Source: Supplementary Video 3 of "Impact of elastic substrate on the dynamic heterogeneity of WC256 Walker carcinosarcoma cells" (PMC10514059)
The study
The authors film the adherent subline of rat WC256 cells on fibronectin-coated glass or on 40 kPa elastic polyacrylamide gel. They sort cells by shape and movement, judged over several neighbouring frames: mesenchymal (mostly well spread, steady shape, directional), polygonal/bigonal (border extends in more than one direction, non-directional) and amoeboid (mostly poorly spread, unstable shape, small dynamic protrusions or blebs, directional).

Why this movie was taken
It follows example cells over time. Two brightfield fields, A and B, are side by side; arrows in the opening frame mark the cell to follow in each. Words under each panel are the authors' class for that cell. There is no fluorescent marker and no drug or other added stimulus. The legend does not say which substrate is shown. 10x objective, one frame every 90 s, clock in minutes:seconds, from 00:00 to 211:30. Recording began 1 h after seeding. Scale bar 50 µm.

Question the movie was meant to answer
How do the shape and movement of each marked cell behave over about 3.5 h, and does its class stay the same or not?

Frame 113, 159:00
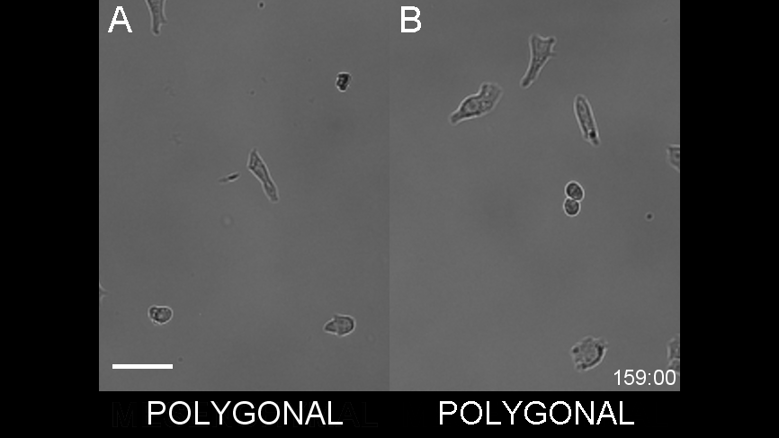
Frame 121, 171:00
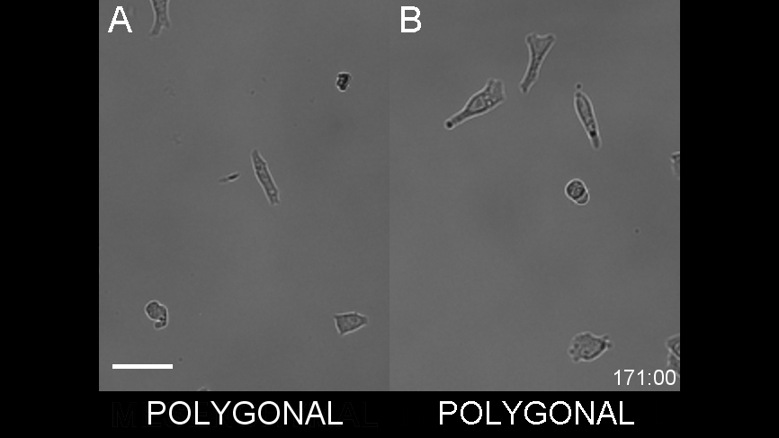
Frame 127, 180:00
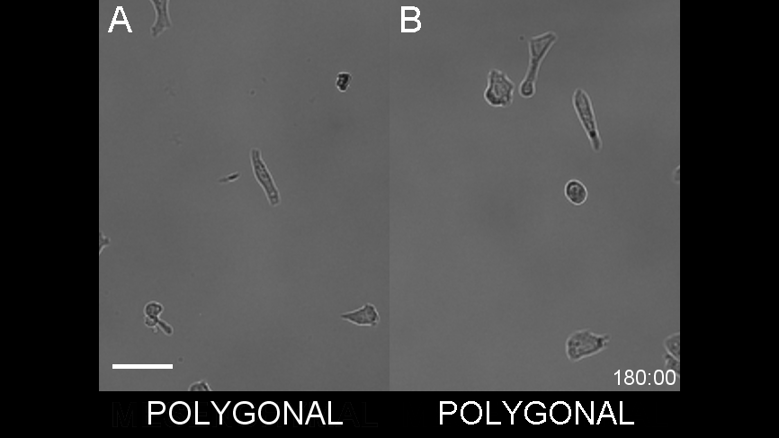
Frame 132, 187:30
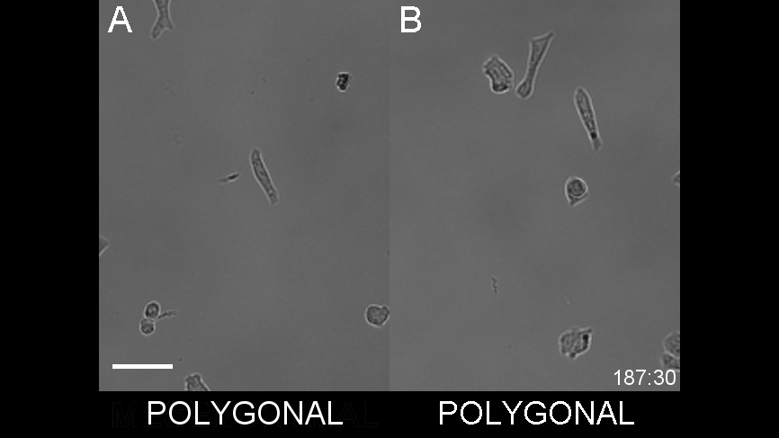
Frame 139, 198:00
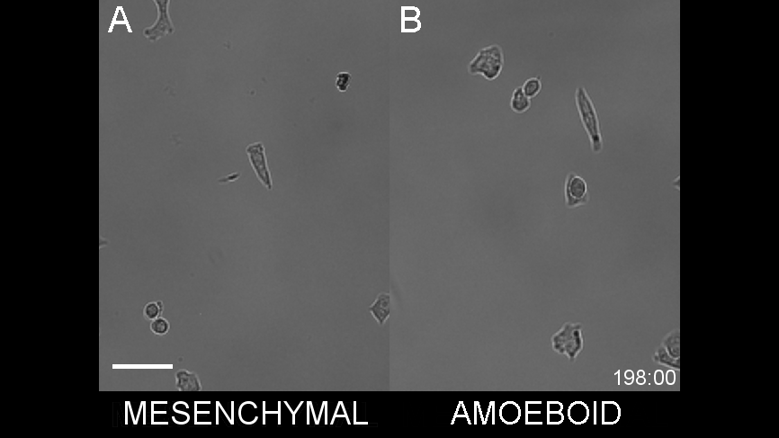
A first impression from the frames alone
One round daughter seems to be covered by or sit on its sister, then slides out: possible transient cell-in-cell or stacking after division. Seen: two separate bodies at 159:00 overlap increasingly and share one outline by about 178:30. A flat pointed skirt then grows around a still-round sphere, and by 211:30 the sphere overhangs the skirt's edge. At 204:00-205:30 a dark line crosses the sphere, as if the flat cell's edge were seen through it. The notes favour simple stacking. A partial engulfment followed by exit would give the same brightfield sequence; in other epithelial cells, mitotic rounding with weak adhesion is reported to promote cell-in-cell invasion. Inference only, because one focal plane cannot separate on top, beneath and inside.

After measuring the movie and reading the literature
One newborn cell perches on its flattening sister
After one tumour cell divides, a round daughter slides over its sister while the sister flattens onto the surface, and the film gives no sign that one cell entered the other, although it cannot rule this out for a few frames.

The decisive test, optical sections through the pair, cannot be made from one brightfield plane. What follows concerns one division, with two others for comparison.

The first reader saw two newborn cells merge into one outline and a round one later slide off a flat one, and asked whether one had been inside the other. The sequence is real. The mother rounds up, and even as she divides one daughter lies partly over the other. They sit side by side, then share one outline by about 178:30. Their footprint falls from 768 to about 554 pixels, less than the rounded mother's 623-643. From 186:00 a thin pointed cell spreads around a still-round body, which wanders to the right, then to the left, and ends about half over the flat cell's edge.

Two measurements favour sisters lying outside each other. In five of five late frames the line crossing the sphere stays within half a pixel while the sphere's centre moves 4.6 pixels, and lies within about 1.5 pixels of the flat cell's free edge (also). So it is the sister's border, not part of the sphere. On the overhanging side there is one bright rim in three of three frames, though two rims closer than about a micrometre would look like one.

Some results do not help. The line could not be recovered in frames 142-143, and in frames 133-138 it does not exceed controls. The sphere's rim fades in places and is not quite circular before frame 146. The clear evidence therefore describes the late state; a brief pocket during frames 126-130 is not excluded.

In Video 2, on glass, another pair stack and shuffle for about 27 minutes and then separate as two cells. A third division, in field A of this movie, ends mostly side by side. Two of three gives no frequency.

That the sphere is above, that the division axis was tilted and that weak grip is responsible are inferences. One opened paper finds more spindle tilt with stronger adhesion.

The source paper excludes dividing and touching cells and does not mention stacking in the passages read; Figs 1, 2 and 4 do not show it. The nearest known result is uneven timing of daughter attachment in ASK1-depleted HeLa cells. Mitotic entosis, including daughters engulfing each other, is known, but enclosure is not seen here. What is left as new is an instance in untreated WC256 cells, of low interest.

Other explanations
(a) Transient cell-in-cell with release, about 6%. For: outlines merge at frames 126-130, and daughters engulfing each other is reported in mitotic entosis. Against: no crescent-shaped host or vacuole ring is seen; the merged footprint (554-570 px) is below the mother's (623-643 px), weak evidence because height and halo are unknown; one rim, not two, on the overhang.
(b) Failed furrow, one binucleate cell, about 1%. Against: two bodies with separate outlines at frame 148.
(c) A dying, detached or passing cell, about 3%. Against: frame-by-frame continuity from the division. Not excluded: later death of the sphere, since there is no viability marker and the movie ends while it is still round.
(d) The line is a fold, furrow or nucleus of the sphere. Against: in 5 of 5 frames it keeps to the sister's edge, not to the sphere's centre.

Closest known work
Nearest: PMC5048754 (opened, passages). ASK1-depleted HeLa cells show uneven timing of daughter adhesion to the substratum, with daughters not in the same focal plane. Same: one daughter attaches late and out of plane. Differs: knockdown in HeLa. Left as new: only an instance in untreated WC256 cells, with the late daughter sliding over its sister.
PMC7758162 (opened, passages): in IP3-receptor-null HEK cells misaligned spindles leave one daughter attached and expel the other. Differs: the daughter is lost; most wild-type cells keep both attached.
PMC4949487 (opened, passages): adhesion affects spindle tilt in HeLa, but tilts are only 5-10 degrees and larger on stronger adhesion, which does not favour weak adhesion as the cause here.
PMC5505699 (opened, passages): mitosis-driven entosis, with internalisation imaged by confocal and EM; enclosure is not seen here.
PMC4749172 (opened, passages): WC256 sublines; no division result in the passages found.

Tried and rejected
The first crops missed the cell and the first duplicate test read a black column; both were redone. The ring fit is unreliable where outlines merge (frames 124-130). The first edge test used a window that moved with the sphere; the fixed-window repeat with refitted centres gave the same result for 144-148 but nothing usable for 142-143 or 133-138. An earlier statement that the rim is complete and sharp throughout was too strong and is withdrawn: it dims to background level in places.

